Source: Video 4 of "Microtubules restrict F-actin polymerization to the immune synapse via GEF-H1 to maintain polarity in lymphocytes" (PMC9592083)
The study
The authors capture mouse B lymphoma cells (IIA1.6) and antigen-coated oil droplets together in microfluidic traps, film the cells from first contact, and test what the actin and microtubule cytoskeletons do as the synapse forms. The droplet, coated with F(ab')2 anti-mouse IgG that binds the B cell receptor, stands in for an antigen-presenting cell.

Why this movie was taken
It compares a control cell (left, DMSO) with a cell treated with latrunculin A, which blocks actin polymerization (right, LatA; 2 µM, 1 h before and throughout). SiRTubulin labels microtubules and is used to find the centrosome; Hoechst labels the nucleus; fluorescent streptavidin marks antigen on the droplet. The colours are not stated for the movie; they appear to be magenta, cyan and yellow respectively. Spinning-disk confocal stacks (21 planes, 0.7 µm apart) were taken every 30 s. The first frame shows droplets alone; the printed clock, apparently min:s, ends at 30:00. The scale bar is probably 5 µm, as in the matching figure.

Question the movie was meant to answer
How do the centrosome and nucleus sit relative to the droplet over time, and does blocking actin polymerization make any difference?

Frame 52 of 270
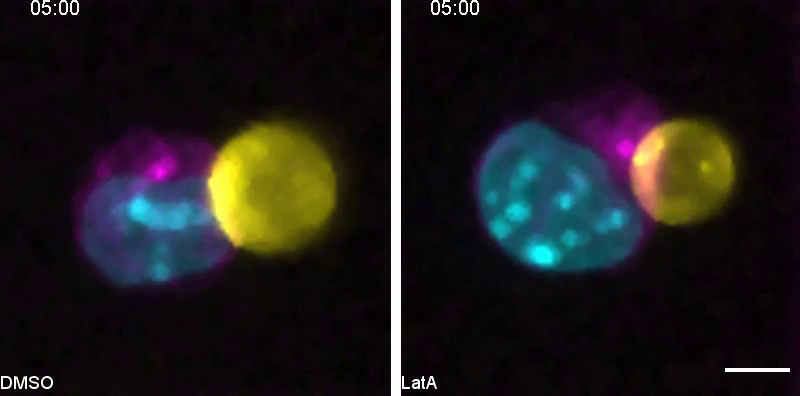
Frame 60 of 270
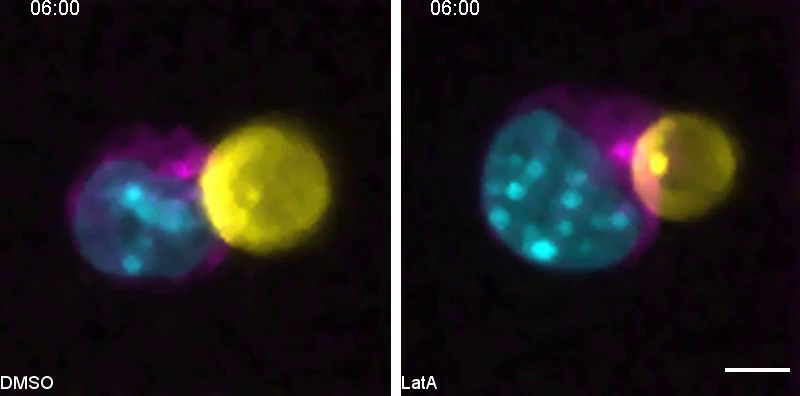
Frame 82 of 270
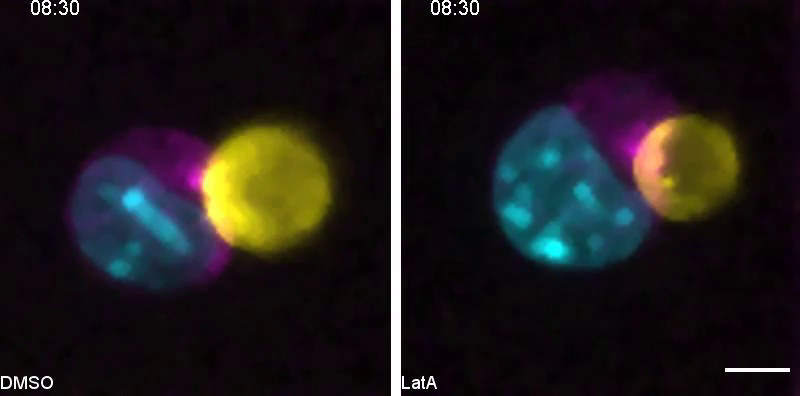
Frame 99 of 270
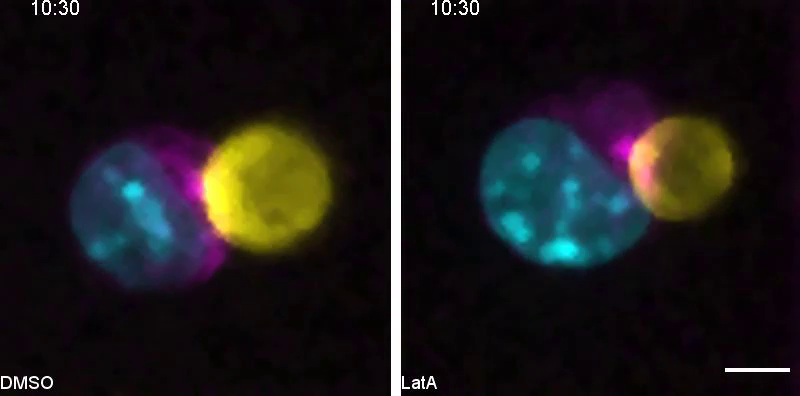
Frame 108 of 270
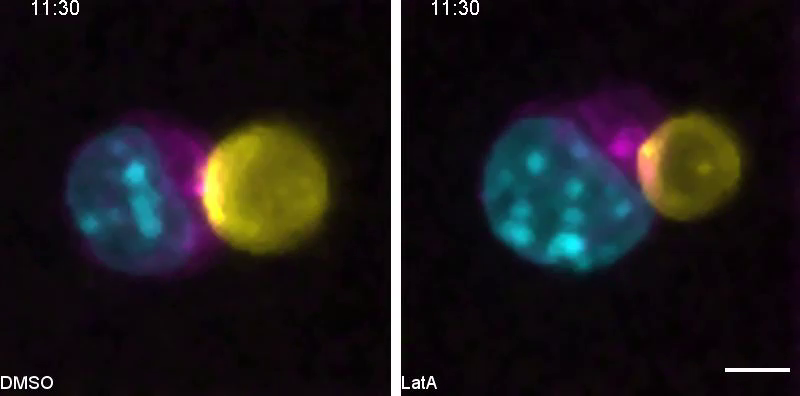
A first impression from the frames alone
Antigen patches recur opposite the centrosome when actin polymerization is blocked. Seen: bright contact patches repeatedly form or persist on the part of the droplet facing the centrosome, notably at 09:00 to 09:30, 13:00 to 17:30, 22:00 to 25:30 and 27:00 to 30:00. They do not spread evenly over the contact. The control also ends with a compact spot beside its centrosome. Established: actin and dynein-microtubule transport have both been proposed to gather B cell receptor clusters. Inference: microtubule transport may be enough to focus antigen at the docking site, or antigen clusters may themselves anchor the dynein that holds the centrosome. Which comes first is open.

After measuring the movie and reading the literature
Antigen patch leans toward centrosome in one cell
In the one B cell filmed with actin polymerization blocked, antigen on the droplet gathered into a patch leaning toward the cell's docked centrosome, but whether microtubules put it there or the cell simply touched the droplet best on that side is untested.

The cause of this pattern cannot be tested here: it needs more LatA cells, patch position with and without nocodazole or dynein inhibition, and a contact outline independent of tubulin. What follows describes one LatA cell and one control.

The antigen patches are real. After colour unmixing, the microtubule dye contributes almost nothing to the antigen signal (M=185, Y=8 at a free centrosome). The very bright LatA crescent of the first minute is mostly nucleus overlap. Some asymmetry predates the cell, because both droplets carry a left-facing crescent before contact, and puncta also appear on the far side of the LatA droplet.

In the LatA cell the patch leans toward the centrosome. From 2 min, antigen at the centrosome angle exceeded that at its mirror angle within the contact in 43 of 57 images and all seven 4-min blocks; the control gave 27 of 57. The mean profile was broad and centred at 180° at 2-10 min, then narrower and centred at 195° from 10 min, with the centrosome near 204° since 2-5 min. Fast movements of patch and centrosome were weakly correlated, without lag, in LatA only.

Several measurements cut against a special link. The brightest angle was no closer to the centrosome than shuffled pairing (p=0.19), and an earlier coupling test passed for two of four measures. The order of events depends on the measure: the brightest part of the patch already leaned that way at 2-10 min, whereas the whole-excess centroid shifted mainly after 20 min. The control patch also narrowed and drifted in the direction of its centrosome. Total excess antigen hardly changed while the droplet back faded by half, so part of the apparent strengthening is bleaching.

The simplest reading is capture of mobile antigen where the cell touches the droplet, on the side not filled by the nucleus (about 55%). The contact arc drifted the same way, and antigen followed it at least as well as the centrosome (rho 0.62 against 0.47). In the paper's Figure 5I, one cell given nocodazole and LatA still has a compact contact spot. Microtubule transport remains possible (about 22%).

The paper shows this cell in Figure 4C and plots reduced but residual antigen recruitment in Figure 4A; I found no comparison of patch and centrosome positions in the text and figures opened. Dynein-dependent gathering of receptor clusters is already described (PMC6591008; PMC4923147). What is left as new is a position relation in one cell.

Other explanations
1. Microtubule-dynein transport of receptor-antigen clusters to the docked centrosome, about 22%, untested. For: late patch on the centrosome side; fast coupling in LatA only. Against: contact spot in the nocodazole + LatA example; nocodazole alone lowers recruitment little (P=0.11); no patch can be followed moving at 30 s; the control shows no centrosome excess over its mirror.

2. Antigen clusters anchor the dynein that holds the centrosome, about 8%, untested. For: the top-40% patch already leans that way at 2-5 min (189°). Against: the mean antigen profile was then broad and centred at 180° with the centrosome at 204°.

3. Whole-doublet rotation or droplet rolling, about 10% as the main cause. For: zero-lag coupling. Against: does not explain narrowing, or a slow shift while the centrosome angle is nearly constant.

4. Pre-existing aggregates, bleaching and display offset, about 5% as the whole explanation, though they contribute. For: pre-contact crescent, far-side puncta, droplet back losing more than half its signal. Against: an offset does not turn an upper/lower ratio of about 1.0 into 1.7.

5. SiRTubulin bleed-through: rejected.

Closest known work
PMC9592083 (source, opened): same cell; reports reduced but residual antigen recruitment and preserved docking in LatA. Left as new: only the relative position of patch and centrosome, in 1 cell.

PMC6591008 (nearest outside paper, opened at passages): discusses dynein-dependent movement of BCR and TCR microclusters along juxtamembrane microtubules as required for central cluster formation (citing Schnyder 2011, Hashimoto-Tane 2011), proposes that Arp2/3 actin flow may be required first, and cites Treanor 2011 for more diffuse microclusters in latrunculin A. Same: microtubule centralization of antigen clusters. Differs: here actin polymerization is blocked throughout, on a mobile droplet, and a patch still leans to the centrosome; transport is not shown.

PMC4923147 (opened at passages): T cell review; microclusters move first by actin, then by dynein on microtubules.

PMC8863768 (opened at passages): in IIA1.6 B cells the nuclear groove and MTOC face the synapse with lysosomes; antigen position against MTOC in LatA was not among the passages read.

PMC6608937 (abstract seen; opened but search words gave no match): actin clearance promotes dynein accumulation at the T cell synapse.

Schnyder 2011 was not found in the searches and was not read.

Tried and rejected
SiRTubulin bleed-through (rejected). Brightest-angle tracking of the centrosome (no better than shuffling in LatA, p=0.19). First fast-coupling test (2 of 4 measures passed). Circle-fit jitter as the source of the coupling (it survives three centre definitions and partialling, 0.30-0.36). A lag that would give the order (peak at zero lag). The bright LatA crescent at 0-1 min: largely nucleus overlap (front/back 1.82 in green, 1.14 unmixed at 0:00). My earlier wording that docking clearly preceded focusing: withdrawn, because the top-40% patch already leans to the centrosome at 2-10 min. Videos 2, 3 and 5 as repeats.

